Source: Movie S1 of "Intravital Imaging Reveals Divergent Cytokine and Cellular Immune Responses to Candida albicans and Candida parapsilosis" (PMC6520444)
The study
The authors inject Candida yeast into the swimbladder of transparent zebrafish larvae, a model of mucosal infection, and use live imaging of transgenic reporter fish to study how different host cell types respond.

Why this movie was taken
To follow the shape, behaviour and identity of individual cells carrying an immune-activation reporter. A living, anaesthetised Tg(NF-κB:EGFP) × mpeg1:dTomato larva, mounted in agarose, was injected at 4 days postfertilization with about 50 to 100 C. albicans yeast cells and filmed about 26 h later. Green: EGFP reporting NF-κB pathway activity; these fish also have some basal GFP before infection. Red: dTomato in macrophages. Cyan: C. albicans. The white outline marks the swimbladder boundary. Single panel; each image is a maximum projection of 13 confocal z-slices (10× objective), so cells at different depths can overlap. Ten consecutive images, 16 min 55 s in total, a little under 2 min apart; no clock is printed. Scale bar 100 µm.

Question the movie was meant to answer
Which cells in and around the infected swimbladder carry the green reporter, are any of them also red, and do the labelled cells move or change shape over time?

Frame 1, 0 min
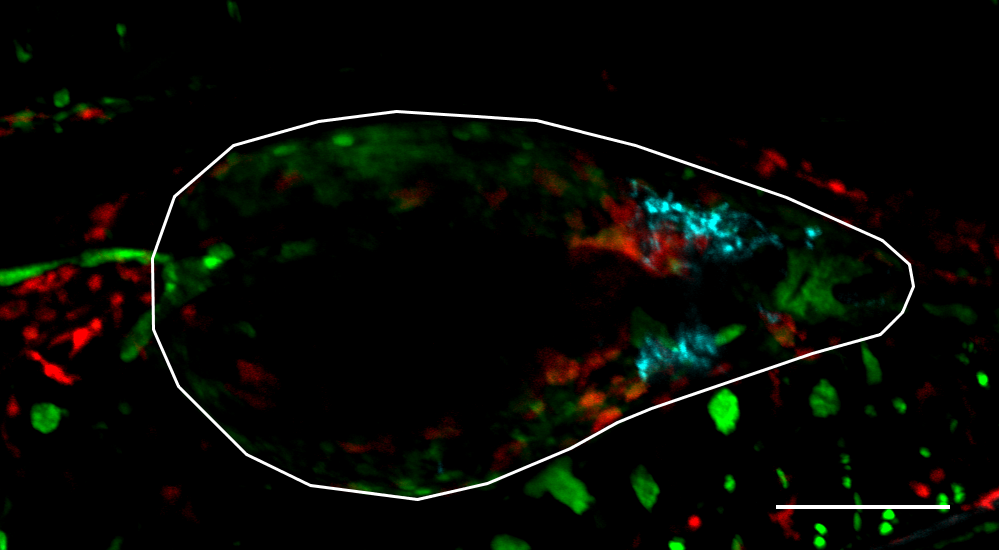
The swimbladder is an air-filled sac lined by a thin epithelium, wrapped in mesenchyme and mesothelium, and it serves here as a transparent mucosal surface. When Candida grows against such an epithelium, receptors on host cells can sense fungal wall components or damage and release NF-κB to enter the nucleus and switch on inflammatory genes, while macrophages and other leukocytes are recruited. The movie asks which cells run that programme, and how they behave.

About 26 h after injection, the fungus is concentrated in two clumps in the tapering part of the bladder, with ragged, thready edges that suggest filaments. Macrophages crowd against both clumps, one group drawn out into a long, pointed extension. Several carry EGFP as well as dTomato. The equally bright macrophages beyond the bladder's broad end show no detectable EGFP, so spillover of dTomato cannot explain the double signal, though cells overlapping in depth could. Their lack of EGFP need not mean inactive NF-κB, because this reporter may be weak in phagocytes (PMC3759345).

Other reporter-positive cells lack dTomato: a broad, sheet-like patch near the narrow tip and dim areas along the wall, probably lining tissue, and a compact elongated cell touching the lower clump, of uncertain identity. A bright EGFP cord runs up to the broad end, possibly the pneumatic duct or a nerve. In other work, uninfected fish of this reporter line show weak EGFP in the mesothelium and scattered EGFP-positive gut cells (PMC3759345), so EGFP far from the fungus may be basal. One frame cannot show motility or rising activation.

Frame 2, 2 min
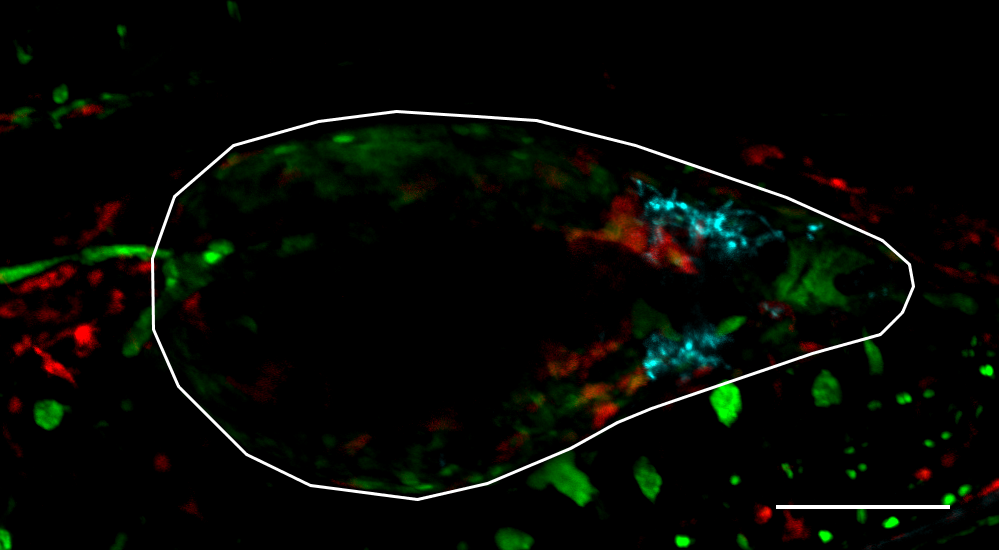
The macrophages are reshaping themselves against the fungus within two minutes, while most reporter-positive, dTomato-negative cells hold still. In the upper group, the part beneath the clump sharpens into a slanting, pointed body, and the long extension on the other side stays out. This probably reflects actin-driven protrusion by cells probing or gripping filaments, though a small focus shift could add to the sharpening.

The clearest change is near the narrow tip, where a compact macrophage becomes a thin arc around a small fungal fragment. That could be early engulfment, but the projection cannot show whether the fungus is inside. As its dTomato moves away, a dim EGFP patch stays behind, so at least some of the double labelling there came from overlapping cells. Macrophages beside the lower clump still carry both signals, which makes true co-expression more likely there.

The tip sheet and the elongated cell touching the lower clump barely change, as expected if they are resident lining cells, though two minutes is too short to identify them.

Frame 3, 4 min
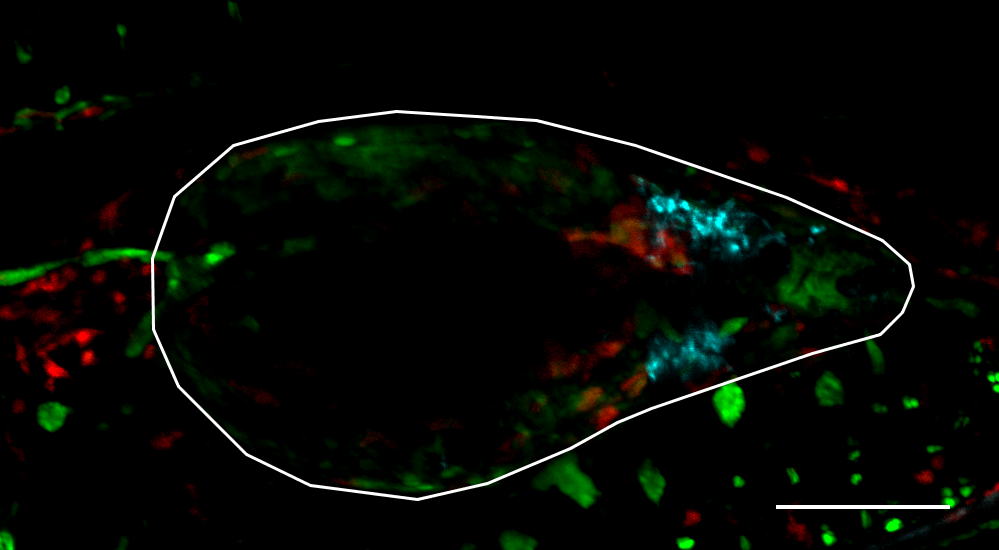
The macrophages keep remodelling while the dTomato-negative reporter cells stay put, so the two populations now differ in behaviour as well as in label. Near the narrow tip, the arc around the small fungal fragment breaks into faint scraps while the fragment remains, which weakens my earlier suggestion of engulfment. The cell may have withdrawn or spread out of focus, and the blurrier fungal filaments make a focal change plausible.

Beside the lower clump, a beaded line of macrophages separates into a compact cell near the fungus and a diffuse remainder. Below it, the double-labelled bodies keep both signals as their outlines round up slightly, which modestly favours co-expression over chance overlap. The upper group keeps its long extension and its place against the fungus, suggesting sustained contact rather than departure. The small, sharp EGFP focus beneath the upper clump behaves differently from the macrophages: it holds its place while the dTomato around it changes shape. It is probably a separate reporter-positive cell or wall structure lying over or under them, so it should not be counted as macrophage EGFP.

The tip sheet and elongated EGFP cell barely change, still consistent with anchored lining cells but not proof of identity.

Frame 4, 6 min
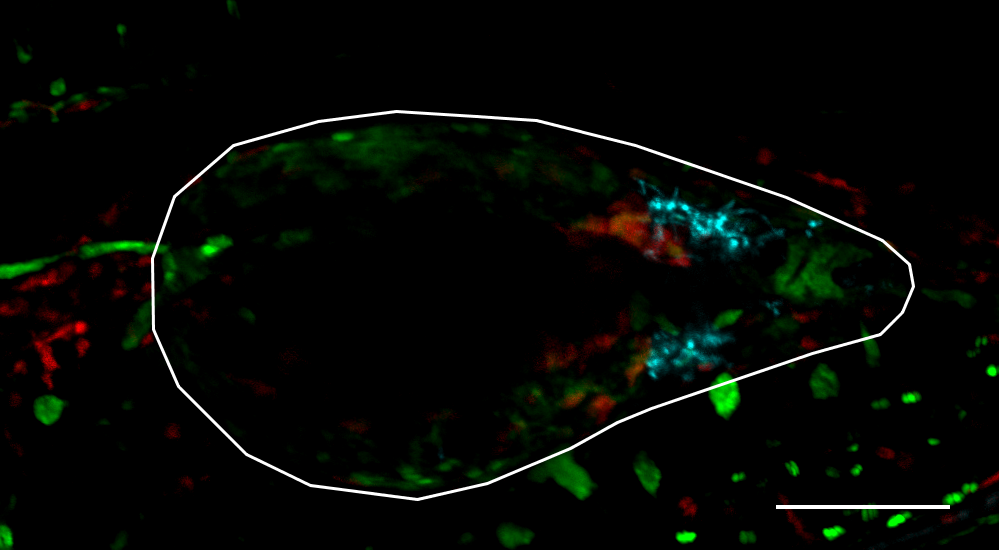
The macrophages keep redistributing their cell bodies along the fungus. In the upper group, the slender extension broadens into a wedge continuous with the main body. The extension has carried EGFP as well as dTomato since the first frame, so the widening is movement of a reporter-positive cell rather than new NF-κB-driven EGFP: cytoplasm probably flowed into the protrusion, or a neighbour moved alongside.

At the lower clump, a double-labelled cell changes from a compact oval into a strip along the fungal edge. Both signals follow the changing outline, strengthening the case for a reporter-positive macrophage, though overlap remains possible.

Macrophages away from the fungus are active too. Beyond the bladder's broad end, two that were separate now touch and form one branched outline, still without EGFP.

Near the narrow tip, the small fungal fragment persists without adjacent dTomato, even though other filaments have sharpened again. This favours macrophage withdrawal over engulfment or simple defocus. The elongated EGFP cell shifts by about 5 µm, and EGFP-bright cells outside the bladder shift similarly, so this is probably tissue drift rather than crawling; it and the tip sheet largely keep their shapes.

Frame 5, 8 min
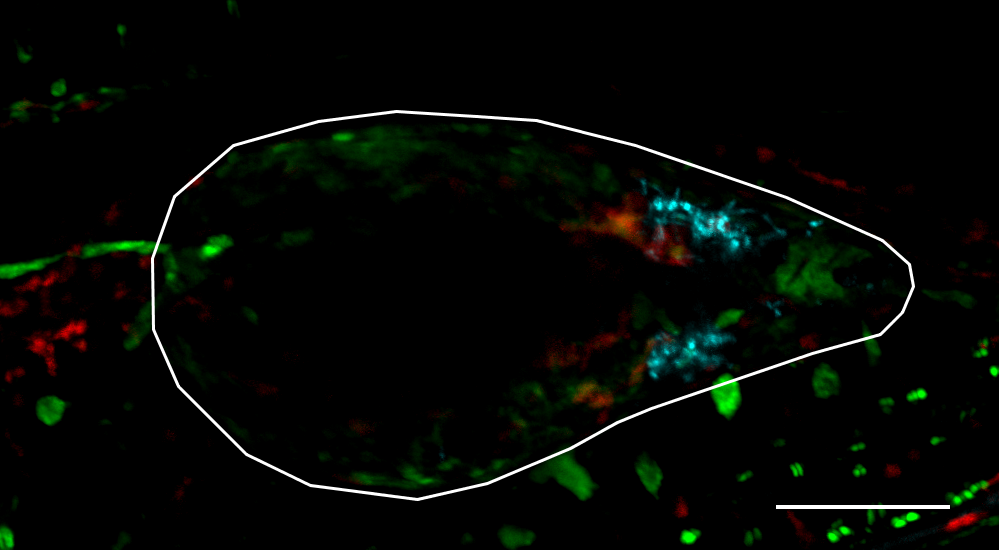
The macrophages keep reversing their shape changes, as expected of cells probing the fungus in place rather than migrating past it. In the upper group, the wedge narrows back to a slender process, and signal gathers into a body with both dTomato and EGFP. The part beneath the clump becomes blunter, while the small EGFP focus there stays where it was, again as if it belonged to something other than the reshaping macrophage. Faint dTomato now overlaps the fungal mass, perhaps a process entering the filaments, or just a cell at another depth.

At the lower clump, the double-labelled strip thins and extends around the fungal edge, while the two bodies below it draw together, still carrying both signals. This continued shared movement supports reporter-positive macrophages.

Near the narrow tip, an elongated macrophage disappears and weak dTomato reappears beside the small fungal fragment. My earlier reading of withdrawal may therefore be too simple: contact could be intermittent, or a thin cell could be moving in and out of focus. The dTomato-negative sheet and elongated EGFP cell remain in place, still behaving like resident tissue.

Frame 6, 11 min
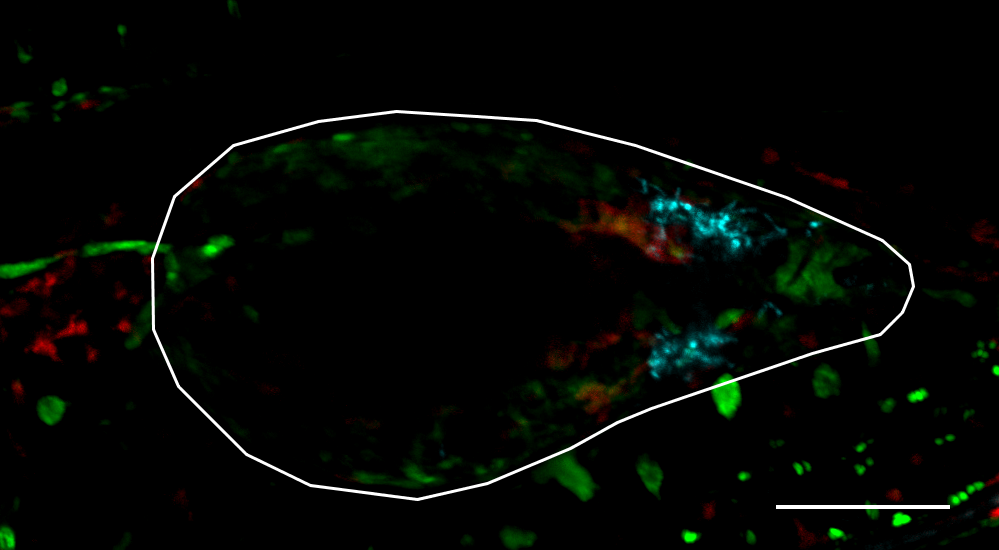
Host cells may now be handling the small fungal fragment near the narrow tip. It changes from a branched shape to an arch about 16 µm across, with one limb reaching toward the elongated EGFP cell, while the surrounding EGFP-positive cells hold position, so drift does not explain it. The faint dTomato beside it disappears, and the weak macrophage signal between the fragment and the elongated EGFP cell brightens and lengthens, with a dim EGFP patch coming up between it and the near limb. A macrophage may have tugged the fragment and then shifted, but a loose filament could also turn on its own. The macrophage overlaps only the edge of the elongated cell, so the two signals seem to belong to neighbouring cells.

In the upper group, the gathered macrophage body spreads back along the clump's near side and sends up a short second branch, and its EGFP spreads with the dTomato. The faint dTomato over the fungal mass is gone, so any process there was brief or out of focus. By the lower clump, the strip thins into a tether leading to the double-labelled body, probably continued probing.

The tip sheet keeps its position and outline, though its dark cleft looks clearer, which fits anchored lining tissue.

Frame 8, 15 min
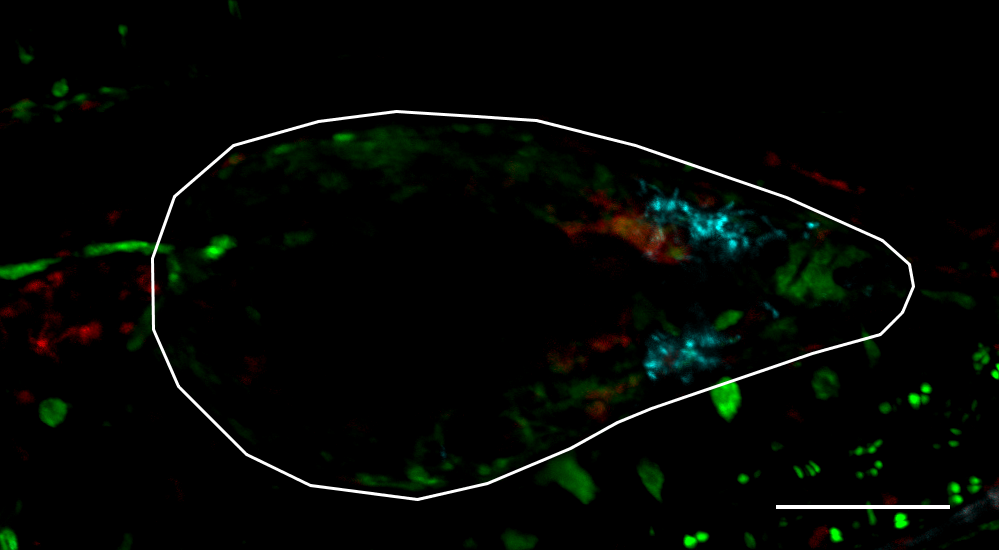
The small fungal fragment has come apart, and a macrophage may have helped. At 13 min the arch is in two pieces: one limb stays where it was, while the other, about 7 µm long, lies some 13 µm away, nearer the elongated EGFP cell, with only traces of dTomato. By 15 min only the fixed limb remains, a rod about 13 µm long, and small fungal specks lie with faint dTomato at the lower clump's edge, about 15 µm from where the loose piece had been. A macrophage may have pulled the piece off and carried it there, or a loose filament may simply have drifted or left focus.

The macrophage that touched the elongated EGFP cell has broken contact, while the EGFP cell keeps its place, shape and brightness without dTomato. They were therefore separate neighbours: a mobile phagocyte and a stationary reporter-positive cell.

The upper macrophages stay on their clump and gather into a denser body that keeps its EGFP; the second branch loses its link to that body. Below the lower clump, one double-labelled body flattens into a strip toward the fungus and the other stays round, each with matching EGFP. The EGFP strands toward the bladder's broad end hold position and ignore these changes, so they belong to other cells.

The tip sheet is unchanged. Outside, the small EGFP-bright cells rearrange in pairs and chains, probably because gut movement shifts each cell between z-slices, rather than because cells divide or migrate.

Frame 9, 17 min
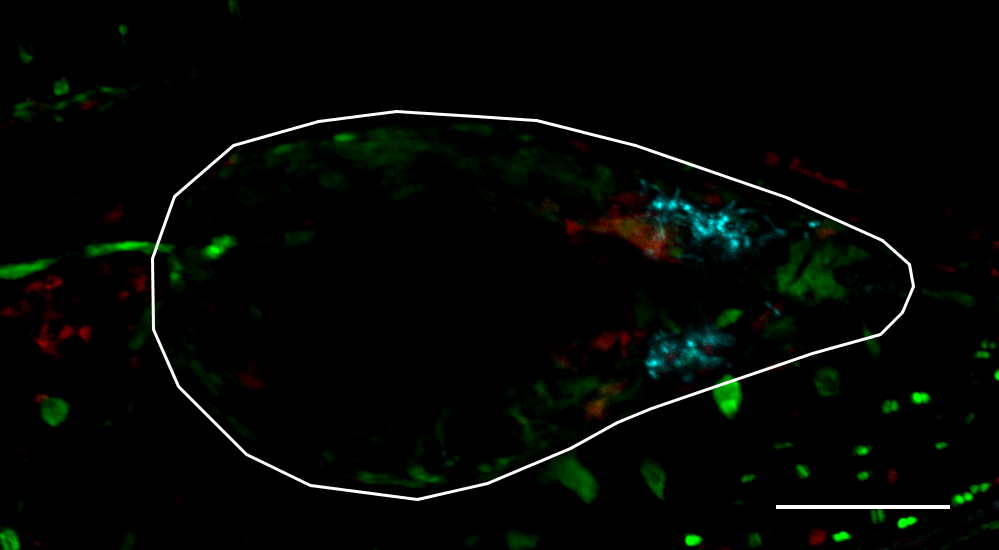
Macrophages are still patrolling around a fungus that largely stays put. Near the narrow tip, dTomato returns beside the small fungal fragment, now a short rod, and partly overlaps its end, which favours intermittent contact over engulfment, although a thin cell moving in and out of focus could look the same. Another macrophage signal broadens beside a fungal speck next to the tip sheet.

The upper macrophages keep their EGFP-containing body against the clump, but the long process pinches to a thin neck and ends in a separate-looking knob. It may be retracting or being left behind, or the knob may be a second cell. Below the lower clump, the rounded double-labelled body brightens in dTomato and keeps its EGFP, so the cell persisted; the neighbouring EGFP strands still lack dTomato.

The tip sheet and elongated EGFP cell have held position throughout, apart from early drift, consistent with resident tissue, though behaviour cannot identify them. Some macrophages probably carry the reporter, but many EGFP-positive cells are not macrophages. Outside, EGFP-bright cells now appear mostly as similarly oriented doublets, strengthening the case for gut motion between z-slices.

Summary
The swimbladder holds Candida at a mucosal surface, where resident tissue and recruited macrophages can sense fungus and activate NF-κB. Over 17 min the two behave differently. (Times follow the frame labels; the stated total makes the true spacing about a tenth shorter.) From 0 min, macrophages crowd two filamentous clumps that stay put, with no measurable growth or clearance. The upper macrophage group remains beside its clump, broadening, gathering and spreading, with a long process that pinches to a thin neck at 17 min. At the lower clump, a double-labelled cell goes from oval to strip to tether (4–11 min), and two bodies below it draw together and then flatten or round up. Near the narrow tip, a small fungal fragment becomes an arch at 11 min, is in two pieces at 13 min, and only one piece remains at 15 min; dTomato comes and goes beside it, so handling by a macrophage is possible but engulfment is unproven. The tip sheet, wall patches and elongated EGFP cell hold position apart from several micrometres of early drift. No EGFP rise is seen; stationary EGFP structures dim by roughly 20–60%, and dTomato fades more, probably largely from bleaching. A small rise could be hidden, and fading cells need not have left.

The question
The movie answers this partly. Reporter-positive cells without dTomato include the tip sheet, wall patches, the elongated cell at the lower clump, a bright cord at the broad end and many cells outside the bladder. Some macrophages at the fungus probably also carry EGFP: in the upper group, the clump-edge cell and the bodies below it, EGFP and dTomato change outline together from frame to frame. A small EGFP focus beneath the upper clump and strands below the lower one do not follow dTomato, so they are probably other cells. Equally bright macrophages beyond the broad end have no detectable EGFP, which rules out dTomato spillover. Projection still prevents certainty. Macrophages change shape and some shift locally, inside and outside the bladder, whereas most dTomato-negative reporter cells in the bladder stay still. Their stability suggests resident tissue but does not identify it. Uninfected fish of this line already have weak mesothelial EGFP and scattered EGFP-positive gut cells (PMC3759345), so not every signal can be attributed to infection.

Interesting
1. Macrophages at the fungus carry EGFP, while those beyond the broad end do not. Contact may switch the reporter on, or activated cells may be recruited or retained. Confidence is high for the difference, low for the cause, and this reporter may be weak in phagocytes (PMC3759345). Imaging single macrophages from before they reach the fungus would separate these.

2. The upper macrophages' long process, roughly 20–25 µm, points away from the clump and ends in a knob at 17 min. It may be a retained tail or a second cell rather than a probe gripping fungus. Confidence is moderate for the direction, low for the meaning. Sparse membrane labelling and faster, higher-magnification stacks would distinguish these.

3. The tip sheet is reporter-positive although the upper clump's main mass lies about 50 µm away, with its filaments ending about 20 µm off and small fungal specks closer still. Epithelial NF-κB can be activated at a distance from the fungus (PMC3759345), but contact with specks, earlier contact or basal EGFP is equally possible. Confidence is low. Compare mock-injected siblings, follow the same fish from before infection, and block cytokine signalling.

4. EGFP strands below the lower clump hold position throughout while dTomato moves over and beside them. They could be mesothelial or other stromal cells, or epithelial edges. Confidence is moderate that they are distinct from the macrophages, low for identity. Epithelial, mesothelial and neutrophil reporters viewed in single z-slices would test this.

